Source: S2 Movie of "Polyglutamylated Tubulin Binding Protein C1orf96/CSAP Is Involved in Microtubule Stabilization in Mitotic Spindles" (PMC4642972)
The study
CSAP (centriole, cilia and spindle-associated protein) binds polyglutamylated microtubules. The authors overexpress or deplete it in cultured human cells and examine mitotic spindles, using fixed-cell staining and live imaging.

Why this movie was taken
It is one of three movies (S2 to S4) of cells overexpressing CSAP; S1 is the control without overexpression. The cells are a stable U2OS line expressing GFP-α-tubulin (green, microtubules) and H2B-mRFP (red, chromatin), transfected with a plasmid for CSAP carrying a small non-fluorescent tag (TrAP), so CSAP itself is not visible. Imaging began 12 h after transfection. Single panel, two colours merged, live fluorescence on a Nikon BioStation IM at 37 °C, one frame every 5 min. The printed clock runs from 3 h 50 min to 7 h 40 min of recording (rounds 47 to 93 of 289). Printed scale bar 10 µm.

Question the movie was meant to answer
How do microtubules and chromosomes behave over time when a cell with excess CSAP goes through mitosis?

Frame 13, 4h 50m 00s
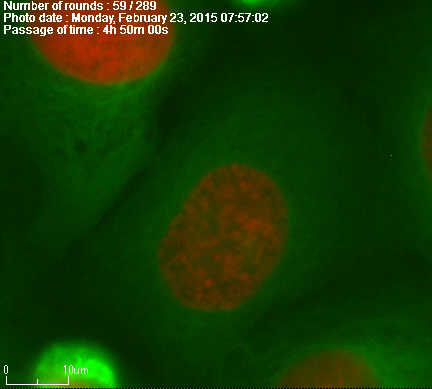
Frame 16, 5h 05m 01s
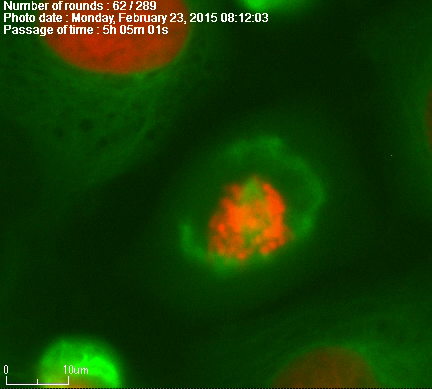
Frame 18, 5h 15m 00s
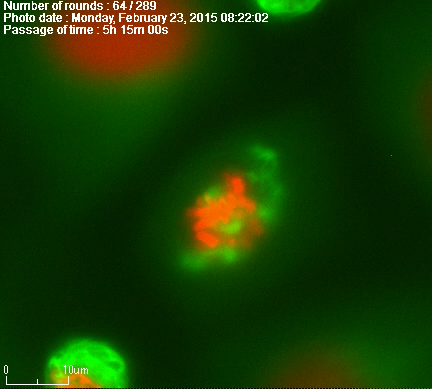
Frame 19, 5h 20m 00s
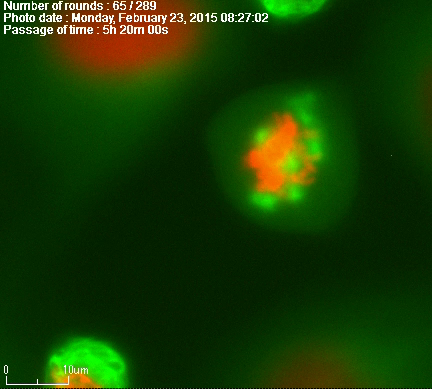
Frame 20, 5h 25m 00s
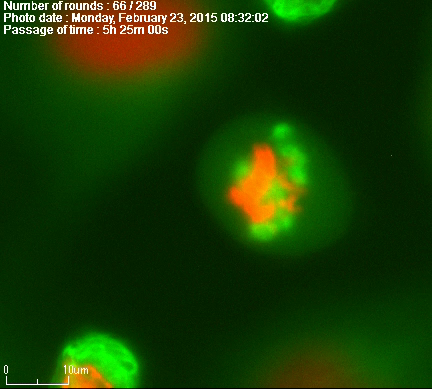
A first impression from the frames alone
A ring of leftover peripheral tubulin collapses inward and becomes extra spindle poles around an already bipolar spindle. Frames: fine tubulin lies near the cell margin at 5h00. By 5h05 it is a broken rim well away from the chromosomes, while a two-ended spindle already sits inside. By 5h20-5h25 the rim has become compact foci against the chromosomes, while the original pair persists. Established: interphase microtubules normally disassemble around envelope breakdown, and extra poles usually come from extra centrosomes or pole fragmentation. Inference: non-centrosomal microtubules, perhaps protected by excess CSAP binding polyglutamylated tubulin, are gathered by minus-end motors into acentriolar poles. The order (bipolar first, poles added from outside) argues against splitting of the original poles.

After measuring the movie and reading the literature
Outlying microtubule rim gathers into extra spindle foci
In 3 of 3 filmed human cells with too much CSAP, and not in the 1 control cell, a rim of microtubules around the chromosomes broke up into extra spindle foci early in mitosis; in only 1 of the 3 were strands seen near the cell margin first, and where the rim's microtubules come from is untested.

Normal cells lose most interphase microtubules around nuclear envelope breakdown, and two centrosomes build the spindle. The one control cell does this: two bright centrosomes, then a bipolar spindle, with no rim.

All three CSAP cells differ: a rim of tubulin around the chromosomes breaks into foci. Polymer origin and motor are untested. The tests needed (photoconversion, faster imaging, a centrosome marker, NuMA or dynein inhibition) cannot be run on these files.

In S2, one frame after the nucleus is last intact, fine strands lie near the cell margin, 6-13 um outside the former nuclear edge, with ridge signal 1.4-2.2 times that of the two frames before. Five minutes later they are gone, and a bright broken rim surrounds the chromosomes with a two-ended spindle inside. The median distance of this outer tubulin from chromatin falls from 3.7 to 1.2 um over the next 15 minutes. The rim becomes two compact masses beside the inner pair, with chromosomes later lying between them and the centre focus. The first reader's observation holds for this cell.

Its interpretation holds only in part. Poles added from outside argue against splitting of the original poles here. Leftover polymer is not shown: the key step falls between two frames, and the outer tubulin excess doubles there, so growth or nucleation probably contributes. Several measurements favour the authors' view of nucleation at the nuclear envelope. In S3 and S4 the rim is first seen at the chromosome edge (8.6 against 8.5 um; 5.2 against 4.9 um). In S2, ridges also sit at the nuclear edge in the strand frame, and if the outline is moved with the chromosomes the later rim falls on it. The radius trace is noisy and rises once, from 5.3 to 6.0 um. Contraction of perinuclear actomyosin, known in U2OS, could also supply the force.

The source prints these frames in Fig 2B and concludes that centrosome-free asters form at once after envelope breakdown, without PCM fragmentation. It does not describe the rim's movement or the margin strands.

The wider behaviour is known. Taccalonolide-treated HeLa cells form asters first at the cortex and need NuMA to mature them. Taxol or a MAP7 that cannot be switched off leaves microtubule clumps that join or disturb the spindle. CSAP makes microtubules resist cold and nocodazole, so this is best read as a new case of that kind. What remains new is one cell in which margin strands precede the rim.

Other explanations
1. De novo nucleation at the nuclear envelope (the authors' reading): about 30% as main source in S2, and the better fit in S3 and S4. For: rim radius 8.6 against chromatin 8.5 um (S3 frame 14), 5.2 against 4.9 um (S4 frame 20); ridges at the nuclear edge in S2 frame 15 and the drift-corrected frame-16 rim. Against: S2 strands 6-13 um outside the nuclear edge one frame earlier.
2. De novo nucleation in cytoplasm or at the cortex: about 15%. For: signal doubles; described as nucleation with taccalonolide. Against: frame-15 strands look like an existing mesh.
These two, the mixed account (50%) and a remainder of about 5% for rivals 4-5 are alternatives for origin.
3. Contraction of perinuclear actomyosin as the main force (not origin): about 20%. For: forms in U2OS, stays 10-15 min after envelope breakdown, contracts. Against: starts too close in to gather S2's margin strands.
4. Splitting of the original poles or extra centrosomes. For: source reports 44% of TrAP-CSAP mitotic cells with more than three gamma-tubulin poles, and this live cell has no centrosome marker. Against: in S2 added masses come from outside an inner pair; 71% of multipolar GFP-CSAP cells have two gamma-tubulin foci.
5. Rounding or refocus alone. Against: the 1 control rounds with no rim, and the S2 rim breaks up and brightens.

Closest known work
Nearest: PMC4015978 (opened), HeLa with taccalonolide/paclitaxel: multi-aster cells pass through a stage with microtubules at the cell periphery and near chromatin; at 1-min imaging of taccalonolide cells asters first arise at the cortex in every multi-aster cell; NuMA depletion blocks maturation. Same: periphery to asters. Differs: drug rather than a MAP; no rim closing on an existing bipolar spindle in the passages read.
PMC5778756 (opened), HeLa: non-phosphorylatable MAP7 or 2 nM Taxol leaves interphase microtubules that clump and disturb the spindle; Taxol can give multipolar spindles. Its Results say MAP7 clusters joined the spindle or stayed outside; its Discussion says they were not incorporated. So a MAP-driven version is already known too; differs in protein, flat Rap1* cells and no rim in the passages read.
PMC13258745 (opened): contracting perinuclear actomyosin in U2OS, a rival force.
PMC4642972 (source, opened). PMC317275 (abstract only): non-centrosomal microtubules in fly spermatocyte spindles.
Leads recalled, not opened: Rusan et al. 2002; Tulu et al. 2003.
Left as new: margin strands preceding a rim that closes on a two-ended spindle under CSAP, in 1 cell.

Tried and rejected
Per-angle outer-peak radius as a presence test: it also picks up the perinuclear shell or spindle edge (control frames score 0.58-1.0 of angles), so control absence rests on locally scaled images. Frames 14-15 of that radius were dropped for the same reason (36% of angles at frame 15). Intensities were not compared between movies because display scaling changes greatly in S1 and S4. The claim that the frame-16 rim must lie outside the envelope remnant was dropped after drift correction. 'Bipolar first' was not established in S3.

